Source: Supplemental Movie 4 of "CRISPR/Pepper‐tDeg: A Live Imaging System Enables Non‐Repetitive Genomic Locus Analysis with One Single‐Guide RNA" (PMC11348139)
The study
The authors build a system to label chosen DNA sequences in living human cells. Nuclease-dead Cas9 (dCas9) and a guide RNA find the sequence. The guide carries Pepper RNA loops, which bind a fluorescent protein fused to a degradation tag (tDeg). The protein is designed to be destroyed by the proteasome unless it is bound to Pepper.

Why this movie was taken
It is part of a two-colour tracking experiment in living HEK293T cells. Telomeres are labelled with an older system (MS2 guide, MCP-BFP) and centromeres with the new one (centromere guide with Pepper, mNeonGreen-tDeg). This file is the centromere channel, shown in greyscale: bright signal is mNeonGreen-tDeg. The telomere channel is a separate movie. Confocal imaging, 60 frames, 3.313 s apart, printed clock 0 to 195 s. Scale bar 5 µm. Whether frames are single planes or projections is not stated.

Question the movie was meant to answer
Do the labelled centromere spots move over about three minutes, and if so, how?

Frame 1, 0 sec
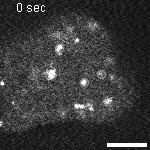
The system is a living HEK293T cell with centromeric DNA made visible in its interphase nucleus. Human centromeres are built on long arrays of alpha-satellite repeats, so many dCas9-guide complexes can bind side by side, and their Pepper loops gather mNeonGreen-tDeg into a focus. Reporter without Pepper should go to the proteasome, which keeps the background low.

The faint haze fills the cell, cut off on one side, and not only its nucleus. The companion telomere movie of the same cell shows the nucleus as a round region about 10.5 µm across, wholly in view, and the haze is about equal inside and outside it. It may be reporter on guides not docked on DNA, or not yet degraded. Foci in the nucleus are scattered rather than lined up on a metaphase plate. They range from about 0.5 µm to a clump over 1 µm wide, and several form a short chain near the lower nuclear border, so some probably contain neighbouring centromeres. HEK293T cells carry over 60 chromosomes, so these are a subset; another alpha-satellite guide labelled some ten or more domains in HEK293 nuclei (PMC10480159).

Two bright bodies at the cut-off side lie about 3.5 and 5.5 µm outside the nucleus, in cytoplasm, so they are very unlikely to be centromeres. Reporter accumulations, lysosomes or autofluorescent granules are possible. Thin circles around three foci are drawn marks.

The movie will test whether the nuclear loci jiggle within confined chromatin, travel, or drift with the whole nucleus. One frame cannot tell.

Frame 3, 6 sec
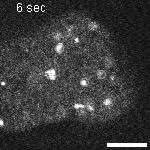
The centromeres barely change position over these six seconds, as expected for loci held in condensed pericentromeric chromatin. The small focus in the upper nucleus and the bright central one stay within about 0.05 µm of where they began, about what image noise alone would give. The upper of the two cytoplasmic granules at the cut-off side shifts by about 0.1-0.2 µm, first one way and then back. Its movement reports on the cytoplasm, not on chromatin. The nuclear foci do not visibly move together, so this gives no sign of whole-nucleus drift.

The large clump becomes more angular and the focus near the lower right nuclear border more compact, while both stay in place. Their chromatin may be rearranging or tilting through focus, but photon noise could do the same. One tiny, dim spot is gone by 3 s; it lay in the cytoplasm, so it was noise or a mobile particle rather than a chromosomal locus. The persistent nuclear foci show that enough reporter stays bound to mark these arrays continuously.

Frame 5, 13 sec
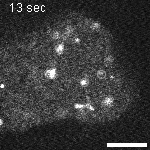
The centromeres stay where they were, while a body in the cytoplasm makes a clear excursion. The bright central focus moves less than about 0.05 µm, and the other nuclear foci shift by no more than about 0.15 µm. The upper cytoplasmic granule at the cut-off side moves about 0.3 µm over 7 s, in two successive steps the same way. Two aligned steps are common in a random walk, and a vesicle or aggregate in cytoplasm would be freer than a chromosomal locus. The lower granule moves first one way and then back, so the two are not carried together.

In the lower chain, signal is brighter in the gap between two foci, so neighbouring arrays may have tilted into focus; similar signal was there at the start, and fusion is not shown. The lower right focus is broad again, so its earlier compaction was probably focus change or noise. The large clump keeps changing outline in place, as if its parts move locally, although noise contributes.

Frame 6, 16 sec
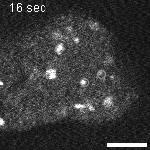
The centromeres remain in place while the upper cytoplasmic granule takes its largest step so far: roughly 0.3-0.4 µm in 3 s, mostly along the edge of the view and partly out of it. The lower granule moves further into view at the same time, and all the main nuclear foci shift by less than about 0.1 µm. The cytoplasmic bodies therefore move separately from each other and from the nucleus, as expected for small vesicles or aggregates stirred by the cytoplasm. Nothing here shows a freer class of centromere. Cropping makes both granule positions uncertain.

In the lower chain, the bridging signal weakens and the right-hand focus dims, which fits arrays tilting or shifting through focus, or noise, better than fusion. The large clump becomes squarer without relocating, so any rearrangement is internal, or noise. The central focus sits slightly off-centre in its drawn circle, a fixed reference that shows how little the locus has moved.

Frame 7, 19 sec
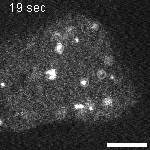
The centromeres hold still again, while the upper cytoplasmic granule changes course, which argues against steady transport along one track and fits a random walk. After stepping partly out of view, it comes back in by about 0.2-0.3 µm and is whole again. The lower granule does the reverse, slipping almost out of view. The central and upper nuclear foci stay within about 0.1 µm, so neither granule is being carried by the nucleus.

The large clump opens a notch on one flank without relocating. Its member arrays may be shifting or tilting relative to one another, although noise still limits that reading. In the lower chain, the bridge is weak and the right-hand focus is compact again. Its dimming at 16 s was therefore temporary, probably from a change in depth or noise, and the two arrays have not fused.

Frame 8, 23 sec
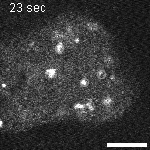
The large clump makes the main nuclear change in this step: it loses signal along its lower flank while its upper edge holds, so its brightness centre shifts about 0.17 µm without the whole clump relocating. Noise alone would move it only about 0.03 µm, so some of its arrays have probably tilted out of focus or folded closer together. The central and upper foci stay within about 0.05 µm, so the nucleus as a whole has not moved.

The upper cytoplasmic granule moves a further 0.2 µm into view, toward the nucleus but still well outside it. The lower granule also re-enters view, reversing its previous move. The two moved oppositely a moment ago and now share a direction, so their motions are not consistently coupled.

In the lower chain, the right-hand focus spreads into an elongated patch beside its partner but a dim gap remains. Its repeated change between compact and spread fits chromatin wobbling through focus, or noise, rather than progressive clustering.

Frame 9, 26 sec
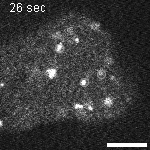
The centromeres again stay put: the central and upper foci move no more than about 0.05 µm. In the cytoplasm, the upper granule reverses and moves about 0.2 µm back toward the edge of view, undoing roughly its last inward step. Repeated turning back over a few tenths of a micron fits a small body jostled in crowded cytoplasm better than directed transport, though this is still a short track. It also dims while nearly whole, so it has probably moved in depth too. The lower granule hardly moves.

The large clump fills in along the flank facing the nuclear centre, with its brightness centre moving only about 0.05 µm. In the lower chain, the right-hand focus becomes compact again, still separated from its partner. Both changes fit small tilts or focus shifts of the arrays, with noise contributing, rather than lasting rearrangement.

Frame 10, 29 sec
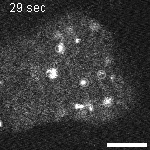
Two neighbouring centromere groups shift together for one step. The focus above the large clump moves about 0.18 µm away from the cut-off side, and the clump's brightness centre moves about 0.13 µm the same way as a notch opens on its opposite flank. The small upper focus follows by about 0.1 µm, while the central focus moves only 0.05 µm and the lower right one slightly the other way. The first two shifts are well above image noise. Neighbouring chromatin may be moving together locally, as reported in other nuclei, but one small step cannot establish that.

In the cytoplasm, the upper granule takes a second step in its new direction, at least 0.3 µm along and out past the edge of view, which explains at least part of its dimming. The lower granule barely moves. In the lower chain, a faint bridge returns, again probably through tilt, focus or noise.

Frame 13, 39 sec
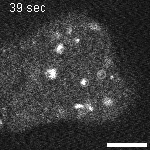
The labelled centromeres keep to fixed positions, and the small group shift seen at 29 s does not build into travel. The focus above the large clump moves back by about 0.15 µm and the clump's brightness centre by about 0.1 µm, undoing most of that step, while the clump changes its notch and outline without relocating. This back-and-forth fits chromatin that is free over short distances but held at longer range; the evidence for coordinated local flow is now weaker.

In the cytoplasm, the upper granule first re-enters view by about 0.2-0.3 µm, then fades at the edge and is absent by 39 s. It has probably moved out of view or focus. The lower granule shrinks at the same edge and dims.

The lower right focus ends dimmer and more diffuse, while the tiny spot at the nuclear border fades and reappears in place. Opposite brightness changes suggest local depth movements, with noise contributing, rather than general bleaching or loss of reporter.

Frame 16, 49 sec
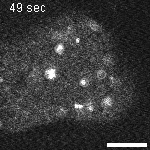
The interior centromeres remain held near fixed positions: over these 10 s the central, upper and small upper foci each shift by less than about 0.1 µm, and the large clump's brightness centre moves only about 0.1 µm. Fifty seconds in, none of these has travelled, as expected for loci that chromatin holds at longer range. The clump's notch opens and fills again in place, so it has not lastingly rearranged.

In the cytoplasm at the cut-off side, a faint body comes into view at 49 s. It could be the lost upper granule or another entering from the edge or a different depth; with no continuous track, its identity remains unknown. The lower granule lasts until 46 s, then dims.

The tiny spot at the nuclear border flickers and ends dimmer, as does the right-hand focus of the lower chain, while the clump stays bright. Depth changes or noise explain this better than general bleaching.

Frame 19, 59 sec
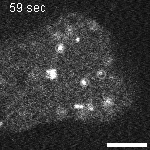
The interior centromeres still hold their positions: at one minute, the large clump and upper focus lie only about 0.1 µm from where they were at 49 s, and the central focus about 0.05 µm, all slightly away from the cut-off side. The left-hand focus of the lower chain and the lower right focus lean the same way by about 0.05 µm. That is near the position error, so a very small shared shift of nucleus, cell or stage can be neither shown nor excluded; no focus travels.

In the cytoplasm, the faint body that had just entered fades by 56 s and does not clearly return, leaving its identity unresolved. The lower granule brightens again at 53 and 56 s, then shrinks to a sliver as it crosses the edge of view or shifts in depth.

The tiny spot at the nuclear border sharpens in place through 56 s and then almost disappears. Its recurrence at one site favours a held body wobbling through focus over a freely diffusing reporter complex, and makes pure noise less likely.

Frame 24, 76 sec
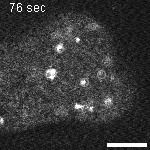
The interior centromeres still keep to fixed positions: over these 17 s the central, upper and small upper foci and the large clump each end within about 0.1 µm of where they were. The clump becomes rounder and dimmer inside, but as before its outline fluctuates without lasting rearrangement.

The lower cytoplasmic granule is much more mobile. It is visible at 62 s, lost at 66 s, partly back at 69 s, nearly gone at 72 s, then well into view at 76 s, about 0.4 µm along the edge from its 59 s position. This is net displacement with gaps, not a measured step. Its freedom contrasts with the steady nuclear foci, as expected for a vesicle or aggregate that is not attached to chromatin.

The tiny spot at the nuclear border returns sharply at 62 s and flickers within about 0.2 µm thereafter, strengthening the case that it is held in place. The lower right focus becomes more compact by 72 s and stays so, probably through a small depth change.

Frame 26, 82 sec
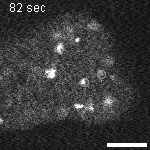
The interior centromeres remain confined: over these 6 s the large clump, the central focus and the two upper foci each shift by less than about 0.1 µm, little more than image noise would give. The small upper focus dims at 79 s and is bright again at 82 s in the same place, as expected for a tethered array dipping briefly through focus, or for noise.

The lower cytoplasmic granule again proves unsteady. It slips almost wholly out of view at 79 s and partly returns at 82 s, close to its 76 s height along that edge. Movement back and forth across the edge fits local jostling better than sustained travel, although depth changes could contribute.

The lower right focus loses its compact shape, stretching at 79 s and becoming diffuse at 82 s without relocating. In the lower chain, signal reaches toward the right-hand focus at 79 s but a gap remains at 82 s, so the two arrays still have not merged.

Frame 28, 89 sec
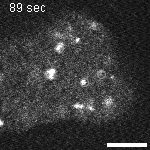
The interior centromeres remain confined: over these 7 s the central focus, the small upper focus and the large clump each stay within about 0.05 µm of their starting positions, and the upper focus within about 0.15 µm. The clump loses signal on the flank facing the cut-off side by 89 s, leaving a more elongated bright core. Its arrays may have tilted through focus, but this is no more than its usual flicker.

The lower cytoplasmic granule moves about 0.3 µm along the edge toward the lower cell border. It narrows to a sliver at 86 s, then comes back further into view and brighter at 89 s. The stillness of the nuclear foci shows that this movement belongs to the cytoplasm, though cropping hides the granule's true centre.

The tiny spot at the nuclear border stays diffuse until 86 s, then sharpens in place at 89 s, again fitting a held body moving through focus. The two lower-chain arrays remain separate.

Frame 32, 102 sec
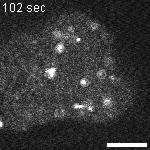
The interior centromeres are still confined past 100 s: over these 13 s the central focus ends within about 0.05 µm of where it was, and the two upper foci and the large clump within about 0.15 µm. The clump's outline keeps changing in place, with no lasting rearrangement.

The lower cytoplasmic granule wanders within about 0.25 µm along the edge. It shrinks at 92 s, comes well into view at 99 s and is narrower again at 102 s. Turning back after its earlier displacement fits local jostling better than sustained travel, though cropping hides its centre. Another body appears in the cytoplasm at the same edge, just below the clump's level, at 99 s and is gone by 102 s. It could be the lost upper granule, but nothing links the tracks.

In the lower chain, the right-hand focus blurs and then sharpens, and a narrow gap remains. The lower right focus fades at 96 s and recovers, while the tiny spot nearly vanishes then and returns faintly. Such recoveries favour small depth movements, with noise contributing, over bleaching.

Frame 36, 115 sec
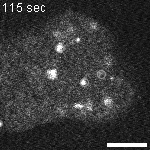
The interior centromeres stay confined, but the large clump makes one small local shift. Its brightness centre moves about 0.25 µm away from the cut-off side and toward the lower nuclear border, mostly in the last step to 115 s; part of this undoes its upward shift of the previous interval. Both its leading and trailing borders shift, so this is more than one flank dimming, although tilt could still contribute. The central focus and the two upper foci end within about 0.05 µm of where they were, excluding a matching whole-nucleus shift and making local chromatin movement likelier; a single step shows no lasting direction.

The lower cytoplasmic granule stays at nearly the same height along the edge, shrinking to a sliver by 112 s and remaining narrow at 115 s.

The dim circled centromere near the tiny spot almost fades out at 115 s, and such dips are within its usual flicker. The tiny spot is faint until it sharpens near its old site at 115 s, and the right-hand lower-chain focus spreads without merging, both fitting held loci wobbling through focus.

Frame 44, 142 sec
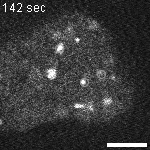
The interior centromeres remain confined over these 27 s, and the large clump's earlier shift does not become travel. Its brightness centre holds its new site until about 135 s, then moves about 0.1 µm back toward the cut-off side, as expected for a tethered locus. The central and two upper foci each end within about 0.1 µm of where they were. The small upper focus looks stretched at 125 and 129 s, then compact again, so its array has probably tilted or moved briefly, or noise distorted it.

The lower cytoplasmic granule is brightest at 119 and 122 s, slight at 125 and 129 s, and partly back at 132 s. By 139 s it has moved about 0.3 µm along the edge, away from the lower cell border, partly undoing its earlier displacement.

Just below the clump's level, another cytoplasmic body enters at that edge by 135 s, is clear at 139 s and almost leaves by 142 s. Its return near the site seen at 99 s suggests the same granule, though this is unproven. The tiny spot ends about 0.25 µm further outward at the nuclear border, still in its usual neighbourhood.

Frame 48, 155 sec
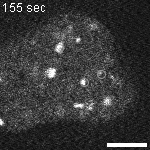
The interior centromeres remain confined over these 13 s: the central focus, the two upper foci and the large clump each end within about 0.15 µm of where they were, in directions that differ and do not suggest whole-nucleus drift. At 149 s the clump is notched on both flanks and looks almost cross-shaped, but by 152 s it is compact again. Its arrays have probably tilted or shifted briefly, with noise contributing, rather than separated.

The lower cytoplasmic granule crosses into view at 145 s, narrows at 152 s and returns brightly at 155 s, staying within about 0.2 µm along the edge. Its lasting presence near one site, with such wobbling, suggests that it too is hindered by its surroundings, here cytoplasm rather than chromatin. The body below the clump's level is lost at 145 s and only faintly present later, so it cannot be tracked.

The tiny spot dims at 149 s, then reappears about 0.15 µm back toward the interior, partly undoing its earlier outward shift. The right-hand lower-chain focus becomes compact at 149 s and spreads again, still unmerged.

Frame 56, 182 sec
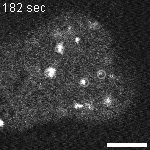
The interior centromeres remain confined past three minutes: over these 27 s the central focus, the two upper foci and the large clump each end within about 0.1 µm of where they were. The clump changes outline without relocating. A thin arc along one flank at 182 s is gone in the next frame, so it is noise or a brief extension of the clump's own signal.

In the cytoplasm, the lower granule almost disappears at 159 s, narrows again at 172 s and is bright by 182 s, only about 0.1 µm from its 155 s height. The body below the clump's level is clear at 162 and 165 s, weak at 168 s and clear again at 172 s, then lost. Its height along the edge changes by about 0.35 µm in the 3 s to 165 s and partly returns. If these sightings are one granule, it moves several times further per step than the nuclear foci, but cropping prevents a reliable track.

The lower-chain arrays remain unmerged, and the signal between them is now weaker than in the first minute. The tiny spot dims near its usual site. Local focus changes or noise fit these better than general reporter loss, because the main foci remain bright.

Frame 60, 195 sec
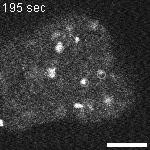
The interior centromeres end the movie as they have behaved throughout, held in place without travelling: over these 13 s the central focus, the two upper foci and the large clump each end within about 0.15 µm of where they were. The clump becomes more ragged and dimmer by 195 s, but neighbouring foci stay bright, so tilt, focus or noise fits better than lasting rearrangement.

The lower cytoplasmic granule stays in view, wandering about 0.15 µm along the edge. Faint signal at that edge near the clump's level is too weak to identify. The lower-chain arrays remain separate. The right-hand one has lost roughly a quarter of its starting signal, with the bridge beside it, while the cell's haze has lost only about a tenth, so slow movement out of focus probably adds to mild bleaching. The tiny spot flickers, then ends diffuse.

Across three minutes, confined chromatin motion explains the nuclear tracks best. Apart from a shared slow shift of about 0.1 µm toward the upper nuclear border, most foci stop spreading from their start after about 10-25 s. The bodies that moved furthest were cytoplasmic and say nothing about centromere mobility.

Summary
In this living HEK293T cell, dCas9-guide complexes bind centromeric repeats and their Pepper loops hold mNeonGreen-tDeg in foci. Unbound reporter is designed to be destroyed, which fits the weak haze, but the haze fills cytoplasm and nucleus about equally. The companion telomere movie of this cell shows the nucleus as a round region about 10.5 µm across, wholly in view. Its foci are scattered, so it is probably in interphase.

From 0 to 195 s the interior centromeres stayed in place. The central focus, the two upper foci and the large clump were never more than about 0.25 µm from their starting sites. The clump changed outline repeatedly and made one 0.25 µm shift by 115 s, then partly moved back. The lower-chain arrays were faintly bridged at times (0, 13 and 29 s) but did not merge, and the bridge faded late.

Two bodies at the cut-off side moved more, in steps of 0.2-0.4 µm, but they lie about 3.5 and 5.5 µm outside the nucleus, so they are very unlikely to be centromeres. The haze fell by about a tenth. The brightest foci are near the display's ceiling and could hide a similar loss, while several dimmer ones lost about a quarter.

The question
Yes, labelled centromeres move, but only slightly and without lasting direction, as expected for chromatin loci held by their surroundings. Comparing 0, 59, 102 and 195 s shows the interior foci at their sites. All main foci share a slow shift of about 0.1 µm toward the upper nuclear border, as does a body outside the nucleus, so the cell or stage probably drifted. With that removed, mean-squared displacement levels off within about 10-25 s at roughly 0.003-0.01 µm² for most foci; the small upper focus keeps wandering slowly. Confined movement on a ten-second scale has also been reported for Chromosome 3 loci labelled with a Pepper-tDeg system (PMC10831063).

Steps of the central, small upper and left-hand chain foci (about 0.05 µm) barely exceed those expected from noise, while those of the clump and upper focus (about 0.08 µm) are roughly twice it. The movie clearly shows lack of long-range travel; fixed cells are needed to set the error for the smallest motion. Unseen depth and one nucleus limit comparison between loci.

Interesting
1. The most mobile bodies are cytoplasmic. The lower one brightens in the same frames in the telomere channel, so it carries signal in both channels. Reporter aggregates, lysosomes or autofluorescent granules could do this. Confidence is high that they lie outside the nucleus, low on identity. Lysosome staining and cells without guide or reporter would test it. Including them would falsely suggest a freer class of centromere.

2. The large clump and lower chain may be neighbouring centromeres that stay together without fusing. The clump's larger wobble could be member arrays shifting against each other. Confidence is moderate for persistent proximity, low for composition, since one long array could also look irregular. CENP-A co-labelling with chromosome-specific probes and super-resolution imaging would count the members.

3. Dim, broad patches near the upper nuclear border recur from 0 to 195 s. Two lie just inside the nucleus and could be out-of-focus centromeres or weakly bound arrays. A third lies just outside it and coincides with a bright body in the telomere channel, so it is probably not a centromere. Confidence is fairly high on persistence and place, low on identity. Z-stacks, CENP-A co-labelling and a non-targeting guide would separate these.

